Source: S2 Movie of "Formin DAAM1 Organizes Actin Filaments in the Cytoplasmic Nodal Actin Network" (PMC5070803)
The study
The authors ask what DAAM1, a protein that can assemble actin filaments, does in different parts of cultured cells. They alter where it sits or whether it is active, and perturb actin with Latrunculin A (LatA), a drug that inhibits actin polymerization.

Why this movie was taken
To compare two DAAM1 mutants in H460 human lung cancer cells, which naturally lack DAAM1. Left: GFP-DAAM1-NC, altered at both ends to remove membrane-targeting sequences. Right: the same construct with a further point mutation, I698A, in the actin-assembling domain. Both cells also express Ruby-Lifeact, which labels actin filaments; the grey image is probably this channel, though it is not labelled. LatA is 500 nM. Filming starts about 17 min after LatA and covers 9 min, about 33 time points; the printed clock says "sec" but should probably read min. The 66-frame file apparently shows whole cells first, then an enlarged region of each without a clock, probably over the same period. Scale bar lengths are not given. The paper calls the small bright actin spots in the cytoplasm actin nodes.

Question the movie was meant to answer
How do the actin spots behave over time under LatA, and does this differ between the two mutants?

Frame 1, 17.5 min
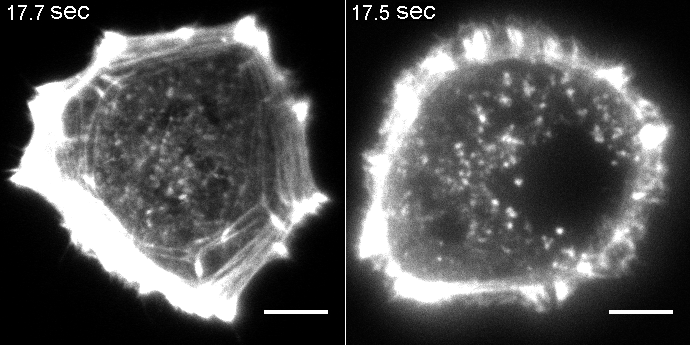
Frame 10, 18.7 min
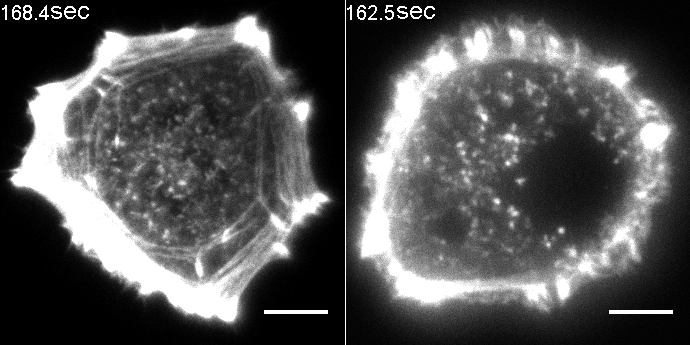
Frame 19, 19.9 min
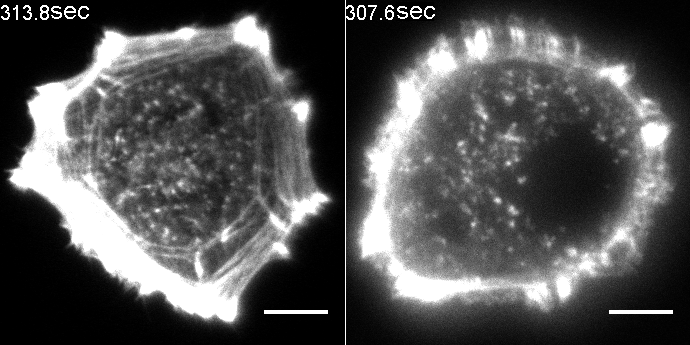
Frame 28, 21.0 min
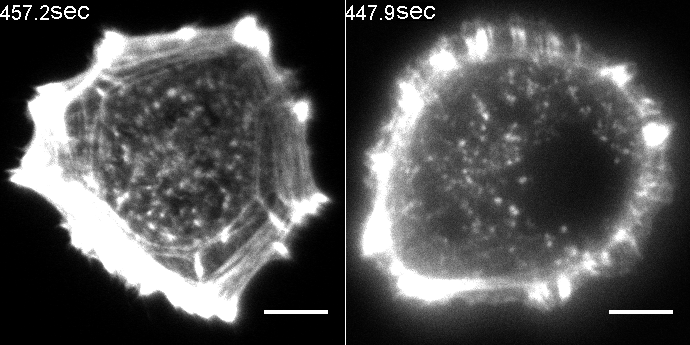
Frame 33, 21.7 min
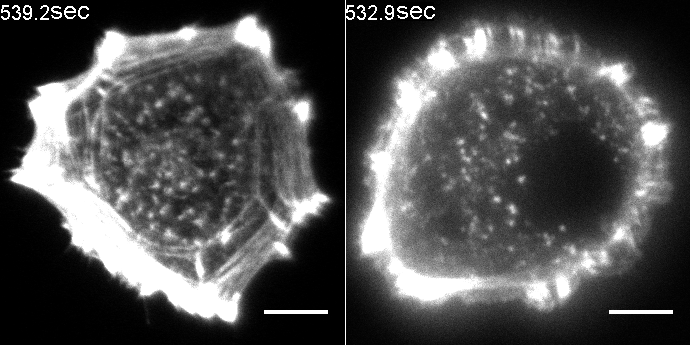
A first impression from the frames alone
The two cells may be imaged at different heights, so mobile and stable nodes could be two different populations. The I698A cell has a large actin-poor area, probably the nucleus, with nodes around its edge, and a broad out-of-focus glow outside its rim. The DAAM1-NC cell shows nodes and mesh across its whole centre with no nuclear void, together with sharp cables. The simplest reading is a plane near the ventral or dorsal cortex in a flat cell against a plane through the nucleus in a taller cell. Cortical nodes in a contractile mesh could be mobile, and perinuclear nodes trapped, whatever the FH2 activity. The notes mention different enlarged regions but not that the focal layer may differ.

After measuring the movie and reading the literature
Two compared cells were imaged under unmatched conditions
In one cell per mutant, the two cells compared differ in their optical view and frame timing, so a difference in focal height is possible but untested; spots far from the dark, probably nuclear area of the second cell also move less than spots in the first, so trapping beside the nucleus is unlikely to be the whole explanation.

The needed test, node mobility against measured height in several cells, cannot be run: the movie has one plane and one cell per mutant. The concern that the two cells were seen at different heights therefore stays open.

The descriptive part holds for this pair. The I698A cell has one dark area of 190 um2, about 15.6 um across and nucleus-like in size; the same search in DAAM1-NC finds nothing above 10 um2. Light outside the rim decays over 1.5-2.7 um in 7 of 7 measurable I698A sectors and 0.5-0.7 um in 8 of 8 NC sectors, although NC is black-clipped. Seven of 33 right-hand frames are exact repeats and none on the left, so native intervals were about 20 s and 16 s. The views are unmatched, but whether by height, cell thickness or microscope mode is untested: the paper does not say which microscope made S2, spot widths are similar, and both cells show peripheral bundles.

The inferred part is weaker. If nodes were still because they are trapped beside the nucleus, far ones should move like NC nodes. Measured with repeats and drift removed, correlation at 240 s is 0.49 in NC, 0.81 in I698A, and 0.69 in I698A beyond 11 um, above 4 of 4 NC zones. Median 60 s displacement is 0.23 um in NC (197 tracks), 0.12 um in I698A beyond 7 um (66 tracks) and 0.15 um beyond 11 um (32 tracks), at 3 of 3 linking radii.

Several results go the other way. Mobility in I698A rises weakly with distance (Spearman 0.23). By per-track RMS the far gap narrows to 0.21 against 0.29 um with overlapping ranges, and AUC falls from 0.76 to 0.71. Node contrast drifts in opposite directions in the two cells, so slow focus change is possible. The NC cables used as a control also lose correlation at long lags. So the gap is reduced, not removed, far from the dark area, and nearness to it may contribute.

The other two movies cannot decide it; a few S3 spots in or beside a dark oval hold still and one does not.

The paper reports and plots the mobility contrast for these cells (Fig 3D) and says untransfected H460 nodes are mostly static. That favours formin activity as main cause, about 60%, but the cause is not tested here. What is left is a caution about an uncontrolled imaging variable in one pair of cells, not evidence for two node populations.

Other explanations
A. Perinuclear trapping as main cause (about 8%). For: in I698A, mobility rises weakly with distance (Spearman 0.23, p=0.008, within one cell); correlation at 240 s falls from 0.86 at 0-2 um to 0.69 beyond 11 um; a few S3 spots in or beside a dark oval hold position, but one does not. Against: far nodes still move less than NC nodes. Dimmer far nodes could by themselves produce the gradient; amplitude-matched near/far tracking was not done.
B. Cortical and deeper nodes are different populations at unmatched height (about 20%). For: void and glow. Against: similar spot width; authors' statement on untransfected cells. Height untested.
C. Same ventral plane, different cell shape: the dark area is raised, actin-poor, a vacuole, or a nucleus pressing on the base (about 25% as the reading of the void, a separate question from the cause of the gap). For: peripheral bundles visible in both cells.
D. Different illumination or modality. Methods lists TIRF and spinning-disk confocal without assigning either to S2. Would explain the glow; untested.
E. Slow focus change during filming. Node contrast drifts in opposite directions in the two cells and NC spots widen in frame 33. Not excluded; could add to NC decorrelation.
F. Repeated frames, density, blur or noise create the gap. Not supported: repeats removed; density matched; noise taken to lag-20 correlation 0.84 still leaves I698A at 0.72 at 240 s against 0.49 in NC; blurring raises NC only to 0.58 (I698A 0.85).

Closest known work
PMC5070803, the source (opened): nearest. Same two cells and same mobility contrast, attributed to FH2 activity. What is left over here is only the caution that the two views and frame intervals are unmatched, plus the distance-from-void measurement.
PMC5708734 (opened): nearest outside paper. Small ventral-membrane actin clusters moving in a myosin-II-dependent way are argued to be distinct from larger LatA nodes. Same: actin spots are more than one kind of structure. Differs: untreated against LatA-treated; no comparison by height or nuclear distance, no DAAM1 mutants in the passages read.
PMC5316839 (opened): actin stars throughout the HeLa cortex including the apical side; live dynamics recorded basally; no mobility by height in the passages read.
PMC13632457 (opened): Daam1/2 as cortical formins in melanoma cells; no node mobility by layer in the passages read.
Luo et al. 2013, J Cell Biol: not opened, not in the open collection under either id tried. The source abstract reports that DAAM1 knockdown reduced node mobility.

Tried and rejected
Two tracker runs failed on invalid values and one correlation run on a missing file; replaced by a check. First cell masks did not enclose the NC cell, so glow and area values from checks were discarded and the glow re-measured. Drift was removed (larger in I698A, about 3.3 px, than in NC, about 0.7 px). Repeated frames, density, linking radius, blur and noise were tested as causes of the gap and did not account for it. NC cables as a slow-structure control: correlation 0.85-0.91 at 120 s against 0.62 for nodes, but the cables also change, 0.71-0.83 at 240 s and 0.43-0.69 at 420 s against 0.49 and 0.36, so this control is weaker at long lags. The S3 void-minimum measurement fell in the wrong place and was not used.

